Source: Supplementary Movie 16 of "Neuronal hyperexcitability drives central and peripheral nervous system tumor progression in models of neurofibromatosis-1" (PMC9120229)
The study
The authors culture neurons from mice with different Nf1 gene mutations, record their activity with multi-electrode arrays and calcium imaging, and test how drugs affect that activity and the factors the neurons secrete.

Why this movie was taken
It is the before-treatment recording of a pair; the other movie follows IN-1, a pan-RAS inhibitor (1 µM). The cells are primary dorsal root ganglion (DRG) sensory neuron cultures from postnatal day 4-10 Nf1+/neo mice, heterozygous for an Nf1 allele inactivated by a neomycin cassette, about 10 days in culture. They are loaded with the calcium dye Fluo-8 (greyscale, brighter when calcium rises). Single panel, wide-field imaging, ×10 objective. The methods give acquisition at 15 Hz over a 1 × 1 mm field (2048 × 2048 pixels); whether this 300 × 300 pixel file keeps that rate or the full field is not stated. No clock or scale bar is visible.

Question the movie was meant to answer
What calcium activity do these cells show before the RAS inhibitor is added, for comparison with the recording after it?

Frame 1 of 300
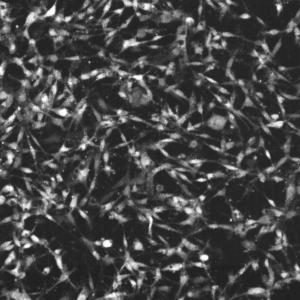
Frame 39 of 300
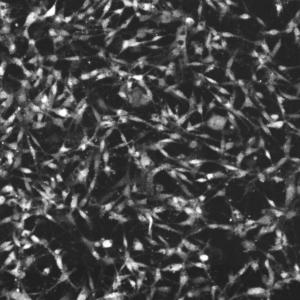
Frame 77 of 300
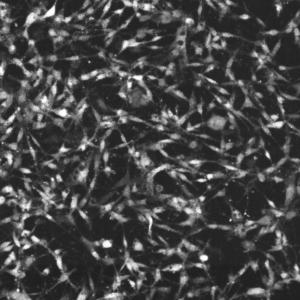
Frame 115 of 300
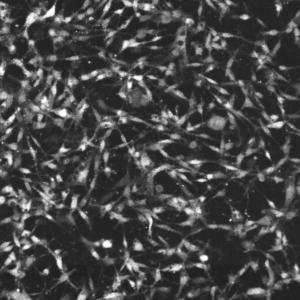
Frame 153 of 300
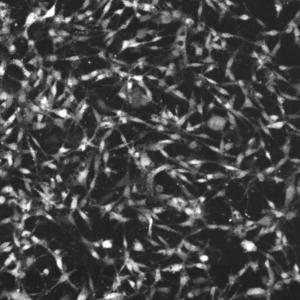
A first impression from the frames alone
One near-simultaneous calcium onset in three structures that are never active together again. Seen: the beaded line is faint at frame 43 and bright by frames 52-60. In the same window the rounded soma flashes (peak near 49) and the curved cell starts its first rise (peak near 65), with the descending limb starting before the arch. The line can be traced back toward the curved cell's arch, with no visible link to the soma. At later soma flashes (152, 225) and curved-cell rises (130, 209, 266) the line does not brighten again as a whole. Established: axons can excite glia through ATP, and Schwann cells answer with calcium rises. Inference: a single axonal event may have triggered the curved cell, which then cycled on its own. That would mean a neuron starts a long glial oscillation without pacing it. Chance remains possible with so few events.

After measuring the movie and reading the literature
Nerve fibre and two cells brighten together once
Once in one recording of mouse sensory-ganglion cells, a thin beaded fibre, a curved cell at its end and a nearby rounded cell all began to brighten within about five movie frames, but the two cells later repeated their own rhythms without the whole fibre, and a single event cannot tell a trigger from a coincidence.

The tests that would decide this (stimulating single axons, blocking ATP receptors, marking the cells) cannot be run on the file, so mechanism and cell identity are untested. What can be seen is one joint onset, in one of four DRG movies opened.

A thin beaded neurite runs from the arch tip of a large curved cell to a bead about 31 pixels above a rounded, presumably neuronal, soma; nothing lit spans that last gap. All three begin to brighten within about five frames. A broken-stick fit puts most of the line at 41.5-42.5, the limb, end bead and soma at 44.5 and the arch at 46.75. But the 10% crossing puts the limb first and the 3 SD rule ties bead and soma. I keep the near-simultaneity, and the late arch by three of four definitions, and drop any claim about which structure leads. Drift, focus and flicker do not explain the event.

The line is not a brief flash that failed to return. Its end bead nearly doubles and stays high for some 250 frames, while bead1 largely recovers. The whole line brightens again at 0 of 2 later soma flashes and 0 of 3 later curved-cell rises. Small changes do occur: the mid-line gains half its first value at the third curved rise, and the end bead 3 grey levels at the second soma flash.

Both cells look self-timed, with three similar soma flashes and four curved-cell rises. Random time shifts put the line and curved cell within 3-5 frames in 8-13% of cases, and both cells near the line in 0.45-1.3%, uncorrected for choosing the trio afterwards. The low joint figure speaks against coincidence; the selection weakens it. A slow foot in the curved cell seems to precede the beads, but I only read it from the plot. Some distant points also step at this time, though similar excesses occur at another time and in other movies.

I therefore judge coincidence of the three somewhat more likely than not caused together (about 50%, against 22% for neurite triggering the curved cell), and the proposed trigger undecided. The nearest known case is calcium in injured neurite bulges followed by Schwann cell spikes; only the unprovoked event and the continued rhythm would be new.

The parts of the paper I read do not mention the line or curved cell. The soma appears to be the Fig. 7G trace labelled IN-1 (r = 0.994), and the Veh trace a cell in the after-IN-1 movie. Labels seem exchanged somewhere, judged from hand-digitised traces, so this field may have been treated.

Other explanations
(a) The neurite's calcium step triggers the curved cell, which then cycles alone; soma coincidental: about 22%. For: contact at the arch tip, line earlier in one fit, curved cell quiet before. Against: the limb rises before the arch although the line meets the arch end; lead not robust; n = 1.
(b) A wider event at frame 40-45 (one branching axon, released ATP, light or mechanical stress): about 15%. For: distant points step too and the step count is raised. Against: most cells do not respond, and comparable excess occurs at frame 274 and in other movies.
(c) The curved cell drives the neurite: about 5%. For: limb is earliest by 10% crossing. Against: 0 of 3 later rises relight the whole line.
(d) The line is a process of the curved cell: about 5%. For: continuous path, tip traces correlate 0.76-0.85 with limb and arch, tip rises at each cycle. Against: beads do not follow cycles 2-4.
(e) Soma is the parent of the line: about 3%. Against: 0 of 2 later flashes relight the whole line; no lit link. For: the end bead +3.0 at flash 2.
Injury-type calcium loading of the neurite is a description of the line that fits the main reading or (a); it was not tested, bead1 recovers and no fragmentation was seen. Focus, drift or compression artefact is unlikely as the main cause.

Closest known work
Nearest: PMC4876115 (opened, passages). In neuron-Schwann cell co-cultures, toxin-injured neurites form bulges whose calcium rises, and Schwann cell spikes follow, reduced by apyrase. Same: sustained calcium in neurite swellings beside a calcium rise in another cell. Differs: toxin-evoked, other neurons, pharmacology. What would be left as new: one unprovoked event, and a rhythm that continues without further neurite events; neither shown to be causal.
PMC4532789 (opened, passages): release from varicosities of stimulated DRG axons raises calcium in oligodendrocyte-lineage processes. Differs: evoked, CNS glia.
PMC11024818 (opened, passages): in vivo satellite glial calcium mostly not locked to neuronal firing in naive mice; supports coincidence. Differs: satellite glia in vivo.
PMC10060658 (opened, passages): electrically evoked oscillating calcium in iPSC astrocyte-sensory neuron cultures. Differs: evoked, electrode readout.
PMC5451166 and PMC6251093 (abstract openings only): neuronal ATP acting on Schwann cells; the second links it to NF1.

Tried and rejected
Focus, drift or flicker as the cause: unlikely. Soma as parent of the line: no connecting path and 0 of 2 later flashes. Following the field after treatment: Movie 17 is another field. A fixed firing order: dropped, because onset definitions disagree. A field-wide event: not claimed; some signals in the sharp-rise map were slow baseline drifts, e.g. (120,272). First registration script failed, rerun. Not run: a fit of the curved cell's early foot, single-axon stimulation, P2 blockers, markers, the other DRG movies.

